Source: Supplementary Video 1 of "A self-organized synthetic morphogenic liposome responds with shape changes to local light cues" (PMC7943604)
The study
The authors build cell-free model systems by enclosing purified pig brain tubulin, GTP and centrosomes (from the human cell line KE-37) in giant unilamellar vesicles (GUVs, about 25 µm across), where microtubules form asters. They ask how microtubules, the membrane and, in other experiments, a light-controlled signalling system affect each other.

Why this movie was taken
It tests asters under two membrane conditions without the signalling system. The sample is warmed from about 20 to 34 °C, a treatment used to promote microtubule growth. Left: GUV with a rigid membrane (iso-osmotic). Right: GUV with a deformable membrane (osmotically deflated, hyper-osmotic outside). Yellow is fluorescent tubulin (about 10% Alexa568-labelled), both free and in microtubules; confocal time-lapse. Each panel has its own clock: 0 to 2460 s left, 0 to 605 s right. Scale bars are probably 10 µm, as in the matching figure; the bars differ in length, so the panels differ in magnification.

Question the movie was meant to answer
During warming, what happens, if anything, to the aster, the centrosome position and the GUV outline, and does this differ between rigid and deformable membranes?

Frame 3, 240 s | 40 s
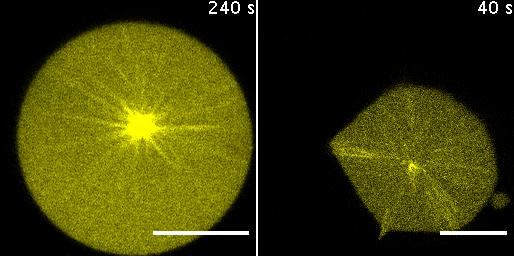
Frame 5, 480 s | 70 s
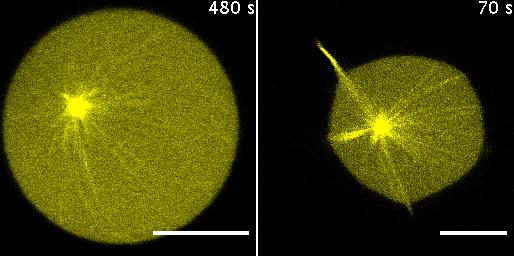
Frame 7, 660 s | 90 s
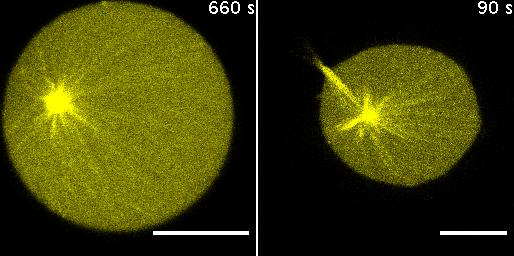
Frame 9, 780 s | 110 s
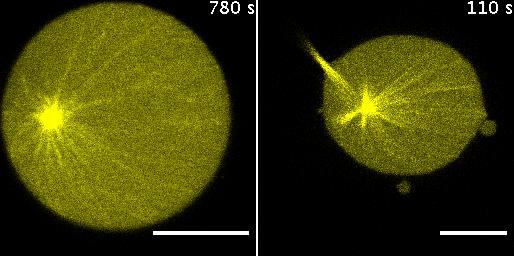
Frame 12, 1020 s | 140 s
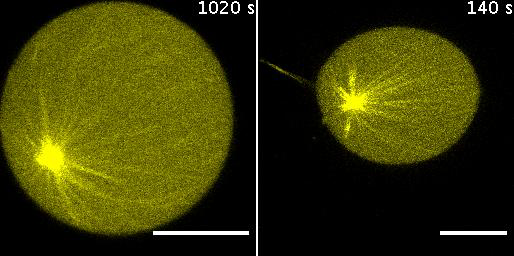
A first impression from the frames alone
Centrosome moves toward its own strongest protrusions instead of being pushed away. Seen: from 60 to 140 s the centrosome becomes more eccentric on the side carrying the thick bundle and long spike. Established: a bundle pushing out a tube should feel membrane force directed back to the centrosome. Inference: either long fibres on the far side push harder, or once a tube yields its bundle bears little load, so that side becomes the soft side and the centrosome is driven in. Sideways zipping of fibres at the tube neck could also draw the aster closer. This would be positive feedback between protrusion and centrosome position, a possible route to polarity that the rigid GUV lacks.

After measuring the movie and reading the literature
Microtubule hub moves toward its nearest membrane spikes
In one floppy artificial cell the microtubule hub moved off-centre into the half carrying the thickest microtubule bundle and spike, but a hub in a stiff vesicle without spikes ended just as far off-centre, so spikes are not needed for the shift and its cause was not tested.

Cause could not be tested here: there is no severing, force measurement or 3D tracking. What can be said concerns movement and geometry, mostly in one vesicle.

A microtubule aster pressing on a membrane feels a reaction force, so a thick bundle pushing out a tube should drive its centrosome away. The first reader saw the reverse, and the pixels agree in this deflated vesicle (1 of 1). Relative to the vesicle's own centre the centrosome offset rises in every step from 0.25 to 0.57 of a radius between 60 and 140 s, then to about 0.75 by 220 s. It enters the half carrying the thick left bundle and the long spike. Alignment is loose: motion is about 35-50 degrees off the spike, whose base slides round toward the pole being approached. The left bundle, nearest the line of motion, no longer visibly reaches the membrane from 80 s.

The rigid vesicle beside it has no spikes, yet its centrosome goes from about 0.1 to 0.75 of a radius. The paper likewise finds no difference in centrosome position between rigid and deformable vesicles at high tubulin (p=0.36). So protrusions are not required for decentring. Growth of fibres longer than the radius is sufficient, and the far-side distance increases at 3.2 um/min, within measured growth speed. Two measurements go against simple far-side dominance. Fibre brightness near the centrosome is higher on the near side in 6 of 9 frames, and the deflated vesicle decentres about three times faster than the rigid one, although their warming histories may differ. A softer, tube-bearing side remains possible.

Repeats are few. None of five opened movies is a warming experiment and none gives a clean repeat. The paper's second warmed deformable vesicle, Supplementary Fig. 1f, shows the centrosome swinging to an existing protrusion and ending at its neck. In Video 8 and Fig. 7a the main tube lies opposite the centrosome, so no general rule holds across these vesicles.

The source paper plots this trajectory in Fig. 1d, with the near-side protrusion track converging on the centrosome angle. Its text already gives recursive feedback between protrusion coalescence and decentring, but describes bundles pushing the centrosome and a final protrusion at the opposite pole. At 60-140 s the strongest bundles are on the other side from what that sentence suggests, a modest gap between figure and text. Title and abstract searches of open papers found no account of tubes as an aster's soft side, which is weak evidence of absence.

Verdict: real movement, probably ordinary pushing-driven decentring; the soft-side idea is open and untested.

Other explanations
1. Soft-side feedback (tubes lower resistance and set the direction of decentring): about 20%. For: a left corner and bundle are visible at 20-60 s, before most of the travel; Supp. Fig. 1f has a corner at about -130 deg before the centrosome arrives; the deflated GUV decentres faster. Against: bottom and right protrusions were present at 20-60 s too; motion is 35-50 deg off the spike; the strongest tube is opposite the centrosome in Video 8 and Fig. 7a. 
2. The paper's reading, bundles in protrusions push the centrosome: about 10% as the cause in 60-140 s. For: it explains a random initial direction and later times, when a far protrusion is present. Against: the strongest bundles lie on the side moved toward, and the far corner is obvious only from 160-170 s. 
3. Sideways zipping or capture at the tube neck draws the aster in: about 5%. For: in Supp. Fig. 1f the centrosome ends at the neck. Against: here it moves off the spike axis. 
4. Focus, tilt or rotation: about 5% as the whole effect. For: single plane and a focus change at 60-70 s. Against: offset rises smoothly from 70 to 220 s with stable area; in-plane rotation cannot change it. Tilt could exaggerate it.

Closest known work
Nearest opened: PMC7943604, the source (by keyword). Same GUV, same decentring and recursive protrusion feedback; differs in saying bundles in protrusions push the centrosome. What is left as new is only the remark that in 60-140 s the strongest bundles are on the side moved toward. PMC7348834 (review, opened by keyword): centrosomes in microfabricated wells and liposomes, pushing and pulling forces; its reference list includes Letort et al. 2016 on centring and decentring, which my title search did not return (not read). PMC4934920 (opened by keyword): membrane-mediated bundling of actin filaments into tubes; no centrosome in the passages read. Not opened, openings seen only: PMC7680900 and PMC12709404 (filaments reshaping vesicles), PMC12078856 (microtubules in hybrid vesicles).

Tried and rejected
GUV drift: rejected, positions are relative to the GUV centroid. Segmentation error: rejected for 60-220 s, area varies by about 6%. Tracker failure: real in frames 1-3 and after about 500 s, so these are not used for the trend. Rigid GUV as the case where the effect should be absent: decentring was not absent (0.1 to 0.75 R), against the idea that it needs protrusions. Near-versus-far brightness as a load estimate: noisy, and near side brighter in 6 of 9 frames, against far-side dominance if brightness meant load. Far-fan axis: biased by my definition of the far half. Automatic spike detection in the signalling movies mostly found rim pixels and was discarded; Video 8 was re-measured separately (centrosome offset 0.20-0.31 R on the side away from the main tube).

